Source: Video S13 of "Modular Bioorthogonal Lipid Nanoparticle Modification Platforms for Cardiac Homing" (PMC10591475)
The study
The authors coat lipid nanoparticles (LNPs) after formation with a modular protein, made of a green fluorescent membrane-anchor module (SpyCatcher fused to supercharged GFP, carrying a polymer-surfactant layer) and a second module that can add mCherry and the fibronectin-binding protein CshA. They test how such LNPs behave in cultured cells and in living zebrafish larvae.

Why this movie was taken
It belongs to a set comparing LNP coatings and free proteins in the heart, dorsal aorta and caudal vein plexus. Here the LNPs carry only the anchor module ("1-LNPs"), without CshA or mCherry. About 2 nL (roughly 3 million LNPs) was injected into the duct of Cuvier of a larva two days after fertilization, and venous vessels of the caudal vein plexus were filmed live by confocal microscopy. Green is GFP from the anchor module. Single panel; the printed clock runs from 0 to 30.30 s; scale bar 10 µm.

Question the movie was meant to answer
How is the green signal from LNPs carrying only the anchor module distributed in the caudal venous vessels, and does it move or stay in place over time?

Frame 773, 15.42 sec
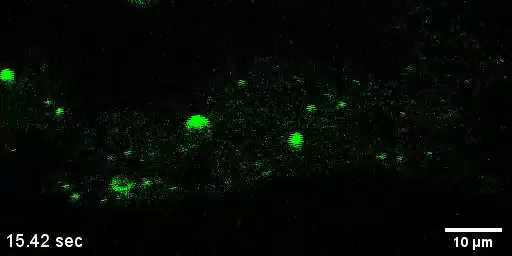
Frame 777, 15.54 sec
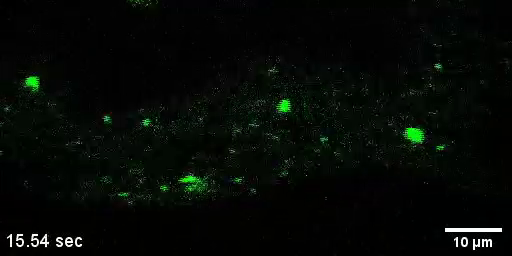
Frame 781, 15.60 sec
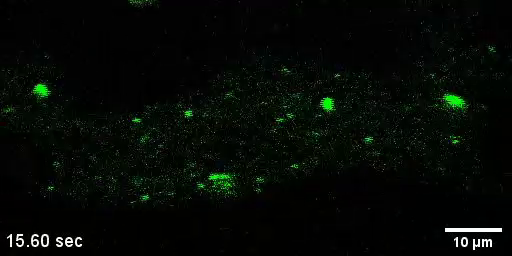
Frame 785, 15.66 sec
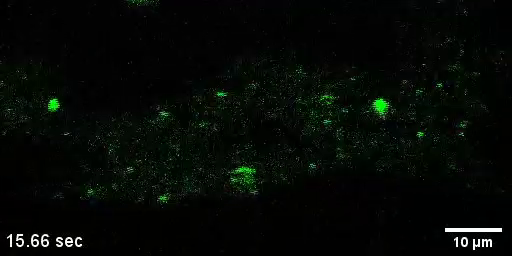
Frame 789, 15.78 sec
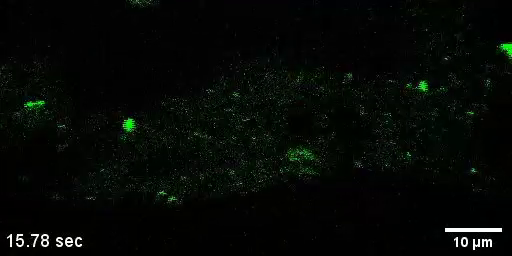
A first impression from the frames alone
One circulating GFP body changes from rim to cap to diffuse zone to dense spot in about 1.2 s. Seen: tracking in the notes follows one body from a bright rim with a darker centre (15.42 s) to a cap (15.54-15.66 s), a patchy zone about 5 µm across (15.78-16.02 s), and an intense body about 3 µm wide at the lower fork exit (16.44 s). Inference: the simplest reading is a compact LNP cluster that tumbles and moves into focus. A blood cell or cell fragment with LNPs on one face would also give rim, cap and diffuse views. That reading matters because it would mean LNPs hitchhike on circulating cells, which the background does not mention.

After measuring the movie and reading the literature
Changing shape of a flowing clump: probably focus
A glowing clump drifting through a fish vein really does look in turn like a ring, a cap, a haze and a dot, but most such clumps in this movie show their bright side toward the top of the picture whatever the flow does, so a clump of lipid nanoparticles going out of and into focus explains it better than nanoparticles riding on a blood cell, although no blood-cell marker was imaged.

Two things cannot be tested here: no blood-cell marker was imaged, and there is no z-stack or bead. The sequence is seen; its cause is inferred.

Seen: one body enters near the lower wall as a faint ring, becomes a cap and then a flat bright line over a halo, fades to a patch 4-6 um wide, and leaves by the lower fork as a compact spot. It was followed in 23 successive time points, 15.30 to 16.62 s, on a smooth path that slows in the fork. It is not unusual: 16 of 32 longer tracks change peak brightness at least two-fold, and several run the same series forward or backward.

The main argument is direction. If caps were labelled faces of tumbling cells, they should point different ways on the two sides of the channel. In this movie 66 of 71 tracks have the bright part toward the top of the picture, but only 39 of 71 to the left: 41 of 42 above the midline and 25 of 29 below it. Symmetric synthetic blobs gave 232 of 473, so the measurement is not biased. S9, S10 and S12 share the upward bias, although flow in S12 runs opposite to the main movie. S7, mostly fixed wall patches, does not (12 of 28). A direction tied to the picture suggests imaging. The body is also dim when broad, and its total light falls 2.4-fold and recovers, as when a source leaves and re-enters a confocal section.

Some results go against this. At 772-775 this body's brightness leans left more than up, so its ring and first cap are not explained by the common direction. The dimmest main-movie bodies are nearly even (1.03), S9 and S12 also lean sideways, and width-brightness correlations in other tracks are mixed. A loose aggregate with real irregular shape therefore remains possible; Figure S17c shows such 1-LNP clusters, micrometres across.

Whole-cell hitchhiking is disfavoured. In S10 red plasma is not reduced around 236 green bodies (1.10 of local mean at 8-12 px, against 0.63 around 1423 cell voids), and neighbouring voids are rarer than at other times (19% against 30%). That is another coating and larva, possible red bleed limits it, and small fragments are untested.

Figure 6c shows such bodies without these shapes. Circulating liposome aggregates in zebrafish are known (PMC7371701), and EVs there move independently of blood cells (PMC8384253). Conclusion: real sequence, probably optical, low interest.

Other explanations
Loose, irregular LNP aggregate whose real shape turns and deforms in view (about 13%). For: Fig S17c clusters are irregular and micrometre-sized; the ring and left-sided cap at 766-775 break the common direction. Against: later caps share one direction with other bodies; ends compact. May act together with defocus.
Blood cell or fragment with LNPs on one face (about 6%). For: would give rim, cap and haze; dim stage is 4-6 um wide. Against: 66 of 71 tracks share one direction; in S10, where cells are dark voids in red plasma, red around 236 green bodies is 1.10 and 1.07 of local mean at 8-12 and 12-16 px, against 0.63 and 0.75 around 1423 voids and 1.00-1.01 at random; a neighbouring void (<0.6) occurs for 19% of 362 bodies against 30% at the same places at other times. Limits: S10 is another larva with 1:3-LNPs, the bodies' red signal may bleed into the ring, and about one in five bodies does have a void beside it. The test could not be run for this body because the plasma in the main movie is too dim and the halo covers it. Fragments and thrombocytes are untested.
Two particles exchanging places (about 2%). Against: smooth path, no second large body.
Noise or compression alone (about 1%). Against: persists 1.3 s.

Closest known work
PMC7371701 (opened), nearest: liposomes in zebrafish embryos form large bright aggregates seen passing through the plane of view in circulation. Same: lipid clusters crossing a confocal plane. Differs: light-triggered cationic liposomes; no rim or cap shapes in the passages read. Left as new: only the description of lopsided shapes, which is probably optical.
PMC8384253 (opened): endothelial EVs flow in larval zebrafish DA and caudal tissue; brightfield showed they move independently from blood cells; EVs may look larger than they are, or travel aggregated. Differs: endogenous EVs.
PMC4379090 (opened): index mismatch broadens the confocal point spread function and lowers its peak. Differs: fixed beads and tissue, spherical aberration, not a one-sided cap.
PMC10371090 and PMC5785499 (search abstracts only): nanoparticles attach to red cells; not zebrafish.

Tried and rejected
First detection script gave no output and was rewritten. Frame cross-correlation failed for S10 (peak at 0-1 px), so no S10 flow direction is claimed. Plasma dip around bodies in the main movie could not be judged because of the halo. Width-peak correlation in other tracks was mixed (+0.79 to -0.70) and is not counted as support. The first upper/lower split used frame height y=130 and was replaced by the channel midline. Detector bias was tested with synthetic blobs and rejected. Photobleaching as the cause of fading rejected: the body regains brightness. Searches for blood-cell-borne nanoparticles in zebrafish found no direct match.

